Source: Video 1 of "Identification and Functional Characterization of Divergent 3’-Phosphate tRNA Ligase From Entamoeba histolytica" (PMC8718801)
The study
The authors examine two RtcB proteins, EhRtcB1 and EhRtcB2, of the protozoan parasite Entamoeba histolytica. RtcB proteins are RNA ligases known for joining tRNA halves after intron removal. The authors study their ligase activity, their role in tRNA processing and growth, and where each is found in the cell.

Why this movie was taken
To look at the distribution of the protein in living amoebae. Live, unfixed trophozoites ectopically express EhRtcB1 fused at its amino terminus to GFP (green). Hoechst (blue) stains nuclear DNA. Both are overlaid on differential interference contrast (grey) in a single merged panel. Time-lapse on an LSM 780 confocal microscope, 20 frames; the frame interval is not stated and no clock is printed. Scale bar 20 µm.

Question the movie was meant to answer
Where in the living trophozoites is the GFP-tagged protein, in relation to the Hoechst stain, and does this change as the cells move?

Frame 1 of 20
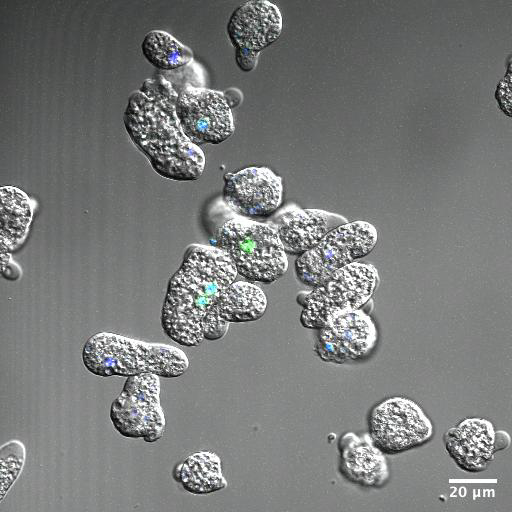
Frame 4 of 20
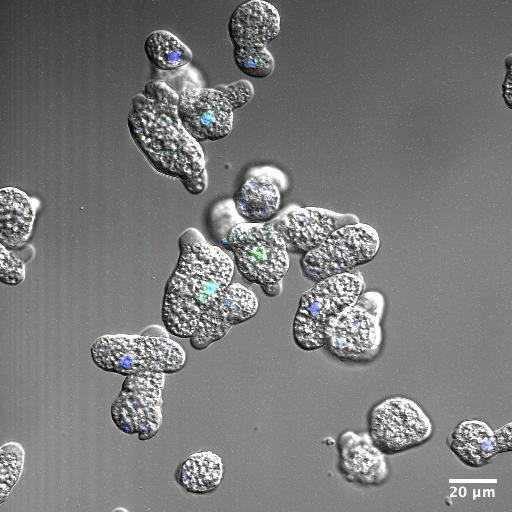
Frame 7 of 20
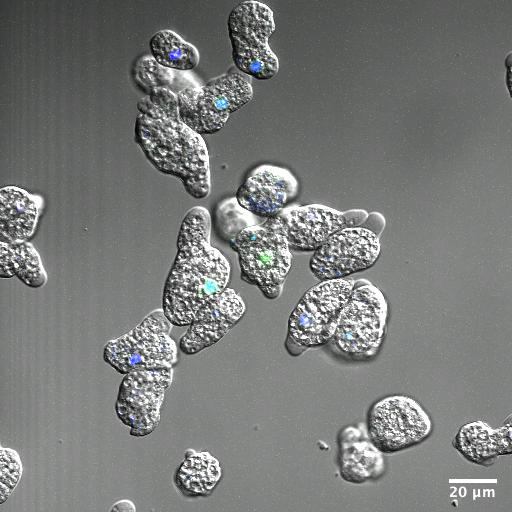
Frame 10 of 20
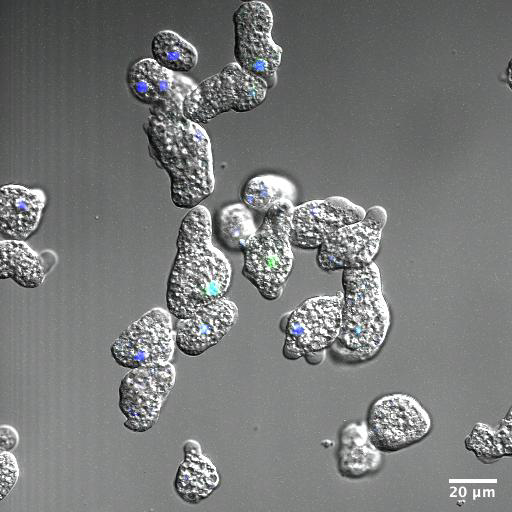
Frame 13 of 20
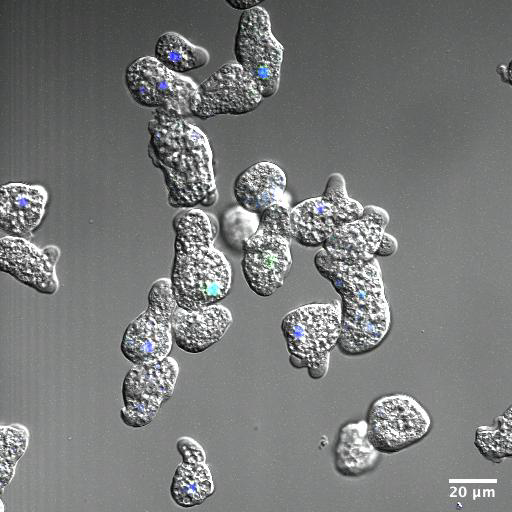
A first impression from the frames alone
EhRtcB1 body goes from nearly Hoechst-free to a GFP rim around a Hoechst-positive centre. Frames: the body is compact and nearly Hoechst-free in frames 1-10, dim and patchy in frames 11-13, then brightens from about frame 14-15. Hoechst rises inside it, and in frames 16-20 GFP extends beyond a Hoechst-positive centre. Established: the nucleolus lies at the nuclear edge in this species. Inference: the fusion may occupy a DNA-poor peripheral nuclear zone or a perinuclear shell, so the early GFP-only phase would be a tangential cut through that zone. Dispersal and re-concentration of the protein, or late dye entry, could give the same sequence. This bears most directly on whether the ligase could act inside or just outside the nucleus.

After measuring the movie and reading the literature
Nuclear RNA ligase sometimes seen without DNA stain
In one living amoeba a compact patch of the green-tagged RNA ligase shows no detectable DNA stain for 14 of 20 frames and then DNA stain appears inside it, but without depth images it cannot be told whether this is a DNA-poor zone of the nucleus, a separate object or an effect of focus.

What cannot be settled comes first. The movie is one focal plane with merged, clipped, compressed colours. The tests that would decide the matter (z-stacks, separate channels, envelope and nucleolar markers) do not exist, so the cause is untested.

EhRtcB1 joins tRNA halves and the source paper places it in the nucleus of Entamoeba histolytica. In one trophozoite a compact GFP body is followed through 20 frames. For 14 frames its Hoechst signal is no higher than stain-free cytoplasm (-144 to 581, against 257 +/- 308) although GFP is strong. GFP dips at frames 4-7 and again at 11-13. Between frames 14 and 16, as the body moves, GFP more than doubles and Hoechst rises to 6,600. The final picture is not a rim: GFP is brightest at the centre and simply wider than the DNA spot.

How common is it? Of five GFP bodies followed, one shows the change, a second is GFP-only in frames 15-20 and never gains Hoechst, and three never show the state in 45 tracked frames. In the single nucleus of the high-magnification movie, a GFP lobe of 1.3-2.9 um carries about a third of the core's Hoechst-to-GFP ratio in 19 of 20 frames, and the reverse is never seen. The centroid offset changes sign, which argues against fixed misalignment. EhRtcB2 movies show only cytoplasmic protein.

The leading reading, by a modest margin, is a DNA-poor zone at or against the nucleus, sliced before the nucleus itself. Against it, the green-only disc (4-6 um) is wider than the lobe and nearly a whole nucleus, fixed HA-tagged protein matches DNA closely, and one nucleus in Movie 4 leaves only a few tenths of a micrometre between DNA and the GFP boundary. Figure 4C shows a nuclear hole slightly larger than the Hoechst by eye. Focus or display cut-off remains open because this nucleus is weakly stained even in focus, although two other nuclei never turn green-only. A separate inclusion or second nucleus also remains open: GFP turns two-lobed at frame 15 and multinucleate cells occur.

The paper says 'predominantly in the nucleus' and does not discuss this; Figure 4B shows slight green excess without comment. The nearest precedent is the peripheral or polar nucleolus of this species, followed by EhDbr1 on the basal side of the nucleus. What is left as new is only that EhRtcB1 may extend into such a place.

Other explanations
1. Optics or display, about 25%: thicker GFP section, 405/488 nm focal offset, or a high Hoechst black level. For: single plane, unknown settings, merged 8-bit clipped data; the target's Hoechst is low relative to GFP even in focus (0.4-0.5 against 0.9-2.7 in the other three), so a cut-off would strike it first; nucleus B's ratio falls from about 2.2 to 1.7 as it leaves focus. Against: nuclei A and B fade or appear in both channels and never go green-only; frame 1 has 80% of the GFP of frame 20 with about 2% of its Hoechst.
2. Separate object, about 25%: GFP inclusion, autofluorescent body, or poorly stained second nucleus, later overlapped by a stained nucleus. For: GFP becomes two-lobed and doubles at frame 15; the second body stays Hoechst-free; multinucleate cells with variable DNA are documented; the text reports 32% truncated GFP-sized product, although free GFP is spread through the cell in Figure 4D. Against: continuous path.
3. Dispersal and re-concentration, or late dye entry, about 5%. Against: neighbouring nuclei are stained from frame 1 and no GFP rise surrounds the body as it dims.

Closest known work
Nearest: PMC4712492 (opened). In fixed E. histolytica, fibrillarin and nucleolin lie at the nuclear periphery in about half of 100 cells and at one or both poles in the rest. Same: edge or polar zone of the nucleus. Differs: other proteins, fixed, no RtcB.
PMC6039765 (opened): EhDbr1, an RNA-processing enzyme, on the cytoplasmic basal side of the nuclear periphery in z planes; such a cap would give a DNA-free plane. Differs: other enzyme, fixed, not also filling the nucleus.
PMC8718801 (source; opened): same protein, called nuclear; no DNA-poor zone described.
PMC2500184 (opened): multiple nuclei with variable DNA; supports rival 2.
PMC13586215 (opened in passages): human tRNA ligase complex, nuclear or cytoplasmic; no comparable cap in the passages read.
Left as new: only that GFP-EhRtcB1 itself may extend into such a zone in living cells. Searches gave no paper on this.

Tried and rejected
- Noise or low sensitivity as the reason for missing Hoechst: rejected, the same measure gives 9,000-16,000 for stained nuclei in focus.
- Fixed lateral channel misalignment: unlikely, offset changes sign and there is no reverse area.
- Simple defocus: not matched by nuclei A and B, but not excluded.
- Hollow GFP rim: not supported.
- Repeated frames: none, consecutive frames differ by 12-14 grey levels.
- Automatic tracks: the target was lost at frames 19-20 and remeasured; the a check linker splits the target in two at frame 7 (its frames 7 and 9 of the first part are a neighbouring spot). Its second-cell track in frames 5-13 follows Hoechst-positive granules (ratio 1.5-1.9), so it is not evidence that this body lost Hoechst.
- Movie 4 sector gaps: too noisy because of vacuoles.
- Lower body beside the left nucleus (frames 1-5, ratio 0.34-0.73): not counted, its disc partly includes the bright neighbour.

